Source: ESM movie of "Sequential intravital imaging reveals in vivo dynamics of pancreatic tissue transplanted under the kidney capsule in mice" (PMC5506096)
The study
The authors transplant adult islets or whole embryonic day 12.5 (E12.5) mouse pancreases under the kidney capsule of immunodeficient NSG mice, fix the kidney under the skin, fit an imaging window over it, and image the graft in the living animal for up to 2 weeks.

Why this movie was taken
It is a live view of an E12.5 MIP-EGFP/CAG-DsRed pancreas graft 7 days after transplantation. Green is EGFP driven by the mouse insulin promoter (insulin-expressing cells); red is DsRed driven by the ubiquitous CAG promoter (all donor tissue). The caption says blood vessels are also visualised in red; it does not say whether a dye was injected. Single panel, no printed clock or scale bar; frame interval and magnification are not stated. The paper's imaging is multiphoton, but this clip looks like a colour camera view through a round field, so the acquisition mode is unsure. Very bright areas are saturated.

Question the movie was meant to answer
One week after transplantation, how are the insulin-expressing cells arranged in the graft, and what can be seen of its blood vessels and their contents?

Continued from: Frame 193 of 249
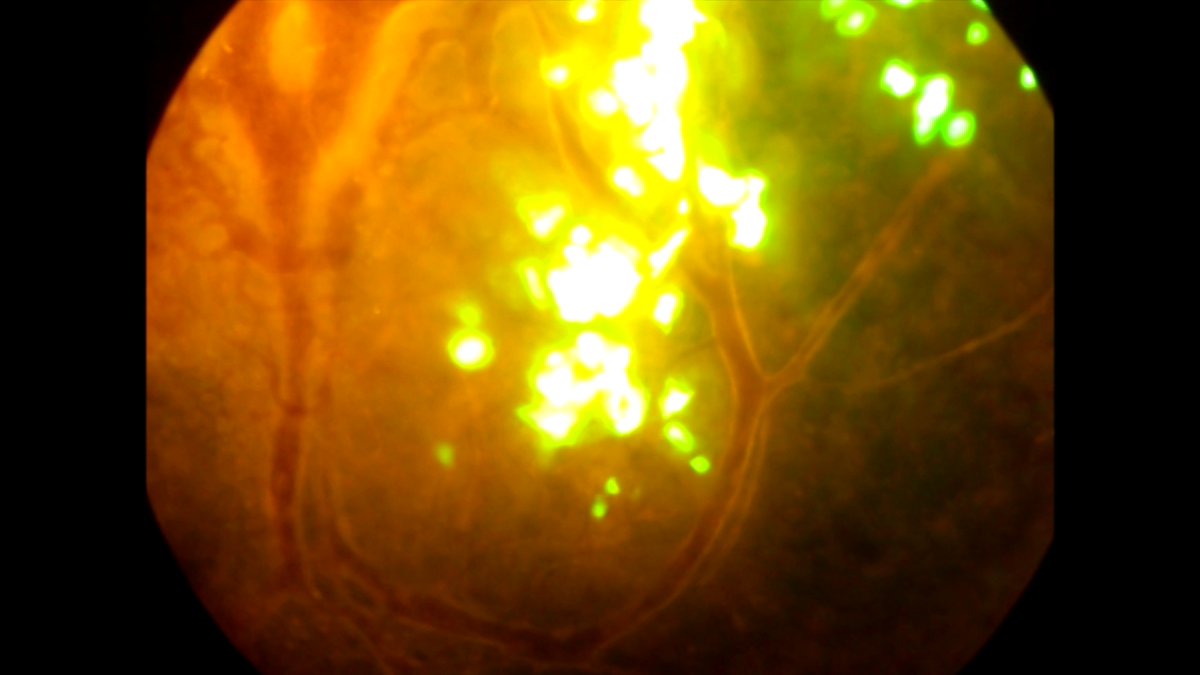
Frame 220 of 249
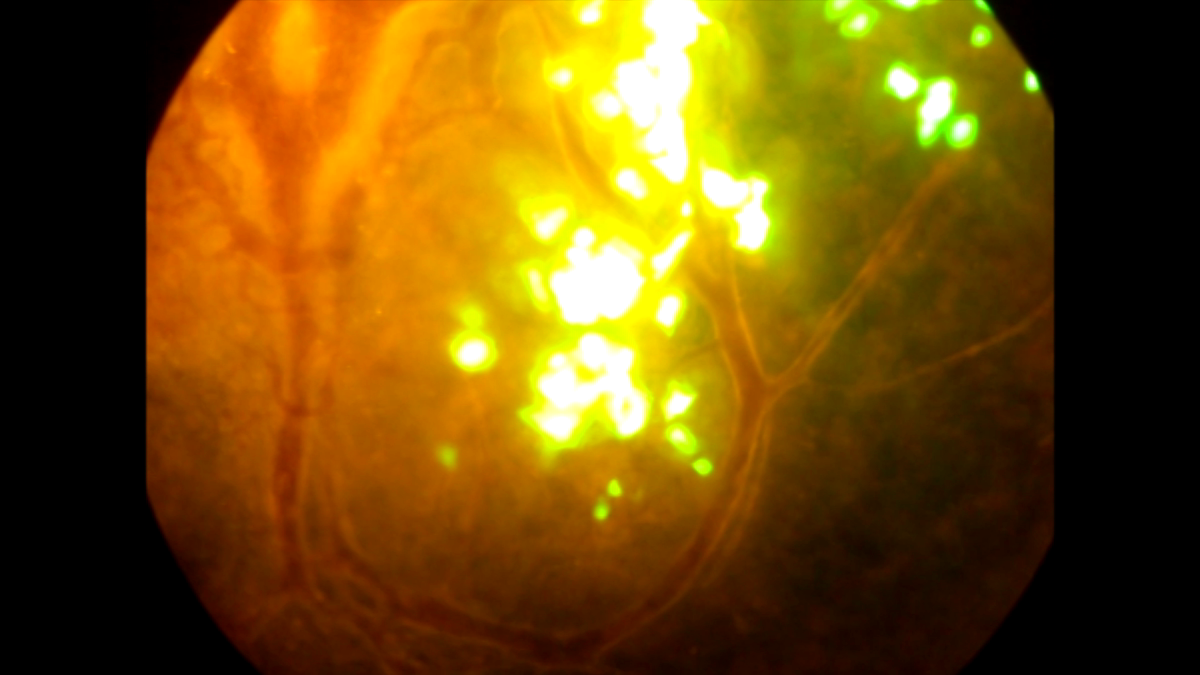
The graft stays in its steady state, with blood still flowing outward along the side branch toward the outlying insulin cells. Its dark streaks travel away from the fork at about half a vessel width per frame, as before, while the walls keep their spacing. Cells and vessels share only a small rhythmic displacement, consistent with breathing.

The insulin cells differ in EGFP brightness, and those differences also hold. Most are saturated, but a few isolated cells below and beside the lower cluster remain dim. These could be young beta cells whose insulin promoter came on recently and which have accumulated little EGFP, or mature cells lying deeper, where tissue scatters their light. The dimmest one also looks blurred, which favours depth for that cell. None brightens here, but EGFP builds up over hours, so a short recording could not separate newly differentiating cells from deeper ones.

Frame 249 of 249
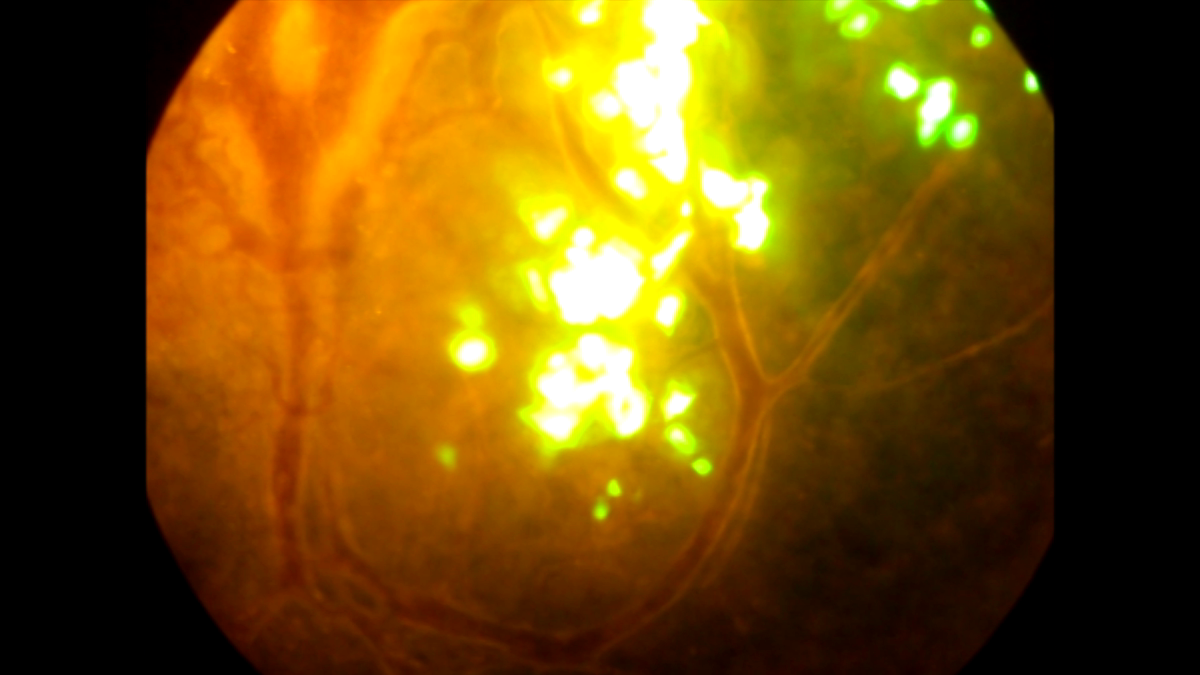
The graft ends as it began, with insulin-cell groups and vessel calibres unchanged and blood still flowing outward from the fork along the side branch. Flow in the second large vessel also keeps its direction, away from its tributaries. Direction is therefore settled for these vessels; true speed is not, because neither the frame interval nor the magnification is given.

The arrangement of the insulin cells fits their age. E12.5 plus seven days brings the tissue close to birth, when endocrine cells of a normal mouse pancreas still form branched, cord-like structures, and long stretches of interconnected islets lie along large blood vessels in the neonate before discrete islets separate, partly by fission (PMC2770846). Here, too, EGFP-positive cells form ragged clusters with outliers, several close to large vessels. Both may follow the same tissue planes, or vessel-derived signals may favour endocrine growth there.

Steady flow through these vessels shows that they are connected to a working circulation, which in this setting must be driven by the host's heart. Whether the vessel walls grew in from the host or came with the donor tissue, this movie cannot say, nor does it show insulin release.

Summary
An E12.5 pancreas continues its endocrine development under the kidney capsule, where its cells depend on a blood supply for oxygen and nutrients and, once mature, for glucose sensing and insulin delivery. By day 7 it holds many cells with an active insulin promoter. EGFP marks dense, ragged clusters, smaller satellites and scattered single cells among branching vessels. From frame 1 to 249 these groups keep their arrangement and the vessels their calibre, so no migration, new differentiation or vasomotion is detectable.

The main activity is blood flow. Very faint dark and light streaks, probably red-cell trains, travel along several vessels throughout the movie. The main trunk carries blood to the fork; from there it runs outward along the side branch toward the outlying insulin cells and up toward the upper clusters. The second large vessel gathers blood from its tributaries and carries it away. Cells and vessels also jerk together about every 16 frames, 15 times in all, with a smaller ripple about every 3 frames and a slow shared drift. Breathing and heartbeat are the likely causes. If so, at the 75–97 breaths per minute measured in other anaesthetised mice (PMC4858227), the clip lasts roughly 10–12 s, far too short for developmental change. Insulin release is not reported by EGFP.

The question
The movie answers most of the question. The arrangement is clear in every frame: insulin cells form irregular, closely spaced clusters with satellites and single cells, several beside vessels, rather than discrete, rounded islets. Saturation hides cell borders and any capillaries inside the clusters.

The vessels are also clear: large trunks, a fork, finer branches and a curved vessel partly encircling the clusters. Their lumens are darker than their walls, which fits haemoglobin absorption more than a bright plasma dye. Their contents move. In the side branch the streaks advance about half a vessel width per frame, always away from the fork; in the trunk they move faster, toward it. Division along the flow makes the trunk probably arterial, and convergence makes the second vessel probably venous. True speed, flow in the curved vessel, and whether vessel walls come from host or donor remain unresolved.

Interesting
First, the stream from the fork and another along the upper cluster meet beside an elongated insulin-cell group and seem to leave together between the clusters. Endothelial signals may favour endocrine cells there, or both may follow the same tissue planes. The converging flow is fairly secure, the route beyond it is not, and the cause of the proximity is a guess. Three-dimensional imaging with an endothelial label, then VEGF-A blockade with daily imaging, would test it.

Second, insulin cells in the lower cluster surround a small, dimmer core that persists throughout. It could be a capillary, a duct remnant or a non-beta endocrine cell. I am moderately sure the core is real, given the saturation, but not of its identity. Lower-exposure optical sections, then staining for CD31, cytokeratin 19 and glucagon, would distinguish these.

Third, the side branch carries travelling streaks, but its thin neighbour stays pale with fixed spots and shows none. This could reflect uneven red-cell distribution, stalled flow or a strand without a lumen. The contrast is secure for streaks of similar strength and speed, but its meaning is not. Labelled red cells with a plasma dye and fast line scans would decide.

